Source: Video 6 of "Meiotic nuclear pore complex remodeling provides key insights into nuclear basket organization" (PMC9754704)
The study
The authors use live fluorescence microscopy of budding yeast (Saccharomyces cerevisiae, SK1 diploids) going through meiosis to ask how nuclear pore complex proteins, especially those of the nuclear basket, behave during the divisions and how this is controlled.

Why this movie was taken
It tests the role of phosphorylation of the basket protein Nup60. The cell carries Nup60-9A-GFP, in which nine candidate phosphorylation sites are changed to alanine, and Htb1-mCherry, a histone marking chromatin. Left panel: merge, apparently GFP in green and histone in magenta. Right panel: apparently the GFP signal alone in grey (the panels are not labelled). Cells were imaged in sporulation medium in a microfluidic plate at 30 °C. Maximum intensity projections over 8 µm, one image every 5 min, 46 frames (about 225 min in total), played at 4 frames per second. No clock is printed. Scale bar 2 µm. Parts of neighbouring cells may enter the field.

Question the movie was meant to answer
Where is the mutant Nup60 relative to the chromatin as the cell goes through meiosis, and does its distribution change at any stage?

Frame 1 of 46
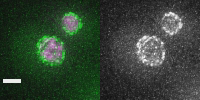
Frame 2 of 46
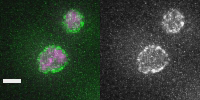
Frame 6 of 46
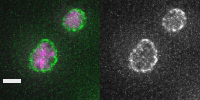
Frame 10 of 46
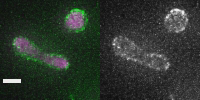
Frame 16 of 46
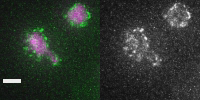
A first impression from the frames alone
Nup60-9A stays as a punctate rim throughout the first division. Seen: the beaded outline persists on both lobes and the neck at frames 10 and 11 and on the rounded lobes at frames 12 and 13, with no frame dominated by nuclear haze. The rim is only dimmer while the envelope is long. Per the notes, the study's normal Nup60 cell loses its rim to haze for one or two frames at this stage. Inference: some of the nine sites are needed for release at meiosis I. A partial or sub-5-minute release is not excluded.

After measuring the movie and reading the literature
Mutant Nup60 mostly stays on dividing nucleus's rim
In one dividing yeast cell, a pore protein (Nup60) lacking nine phosphorylation sites kept most of its rim on the nucleus at the first meiotic division, where the normal protein drifts inward for about ten minutes, and this is what the paper made the movie to show.

What cannot be settled here comes first. There is one Nup60-9A cell, projected, at 5 min steps, so neither repetition, a brief release, nor the cause can be tested from the movies. One test came out against the simplest reading: the mutant does not behave exactly like a core pore protein.

Nup60 belongs to the nuclear basket, the inner face of the pore. Normally it leaves the pores for about ten minutes as the first meiotic division begins. The first reader noticed that in this mutant, with nine phosphorylation sites changed to alanine, the beaded rim persists.

That is right in 1 of 1 cell. An outline is visible on both lobes and the neck at frames 10 and 11, and on the rounded lobes at 12 and 13. With masks taken from the histone signal, rim over core goes from 1.88 before division to 1.50-1.84 in frames 10 to 13. Normal Nup60 collapses from 1.68 to 0.96 and 1.12 and Nup2 from 1.53 to 1.10 and 1.03, each for two frames. Over 36 mask settings the lowest two-frame value is 0.75 of baseline in the mutant, 0.57 in normal Nup60, 0.54 in Nup2 and 0.87 in the core protein Pom34. The mutant falls less than Nup60 and Nup2 in all settings, and more than Pom34 in all. The measure is imperfect: dim Mlp1, reported not to detach, also falls, to 0.58, and looser masks separate mutant from normal only weakly.

The dimmer rim is largely spreading: integrated signal is unchanged while the histone area grows by about a third.

The interpretation, that some of the nine sites are needed for release, is the paper's own conclusion. The text cites this video for 'significantly reduced detachment'. Figure 6B shows this very cell, index 1.56 at onset against 2.12 for the wild-type cell, and Figure 6C plots 82 mutant and 136 normal cells. Figures 5 and S5 narrow it to N-terminal sites and tie it to the kinase Cdc5. None of that cause is visible in the movie.

So 'stays' should read 'mostly stays'. Whether a little release remains is open: the fall exceeds Pom34's, but core proteins in the paper's example cells reach 1.38 to 1.54, and the authors blame nuclear geometry for the Pom34 rise.

Related work on Polo in worms and Nup60 acetylation in old yeast shows similar logic in other settings. The finding is real and correctly interpreted, but it is already reported and plotted, so nothing of the claim is new.

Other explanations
1. Brief release missed by 5 min sampling. For: V1 haze lasts only frames 9-10. Against: normal detachment and reattachment are tightly timed in 58 + 53 cells (Fig S1A), 82 9A cells have a lower index at onset, and with Cdc5 switched on in arrest for 60 min the 9A example cell has DI 1.22 against 1.67. About 3% as the whole explanation.
2. Projection hides haze. Against: the same kind of projection shows it in V1 and V2; the single slice of this cell keeps a rim. About 2%.
3. Partial release remains in 9A. For: 9A falls more than Pom34 in 36 of 36 settings; 9A mean about 1.6 against Pom34 about 1.4 (read by eye from separate plots). Against: one cell each, with V5 having only 4 pre-anaphase frames; core nucleoporin example cells reach 1.38 (Pom34), 1.45 (Nup49), 1.49 (Nup170) and 1.54 (Nup120), close to the 9A cell's 1.56; authors attribute the Pom34 rise to geometry. About 60%, compatible with the main explanation.
4. Dimming is protein loss. Against: integrated GFP unchanged. About 5%.
5. The mutant simply binds pores more tightly beforehand. For: its pre-anaphase index is slightly but significantly lower (Fig 6C). Against: loss of phosphoshift tracks loss of release. About 10%, not exclusive.

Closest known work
Nearest: PMC9754704 (opened, the source paper): same cell, same claim, plotted for n=82 9A cells; nothing in the first reader's claim is left as new. 
Nearest outside it: PMC9020822 (passages opened): Nup60-K467R stays on DNA-circle-bound pores in old yeast; same idea of a Nup60 modification mutant held at the pore, but acetylation and ageing. PMC10355831 (passages opened): in C. elegans embryos, partial plk-1 inactivation leaves Nup53 on the envelope; Polo-driven pore disassembly, but a core nucleoporin in mitosis. PMC10987667 (opened, word search): no match for Nup60 or nuclear pore. PMC6467484 (not opened, abstract): Nup60 SUMOylation dynamics. PMC9884576 (commentary on the source) is not in the open collection.

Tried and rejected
First script failed on an import. GFP-threshold masks were too loose around dim cells; they gave weak or no separation of 9A from normal Nup60 and were replaced by histone masks, then checked over 36 settings. My first statement that 9A behaves like Pom34 was rejected by a check. A percentile 'haze' ratio barely showed the known wild-type haze (0.34-0.37 at V1 frames 9-10 against 0.27-0.36 before) and was dropped. Mlp1 falls in a check although the paper reports no detachment; treated as a failure of the measure on a dim signal. Exposure or bleaching as the cause of dimming rejected with the bystander nucleus. Searches found no independent report of the Nup60 phosphomutant.

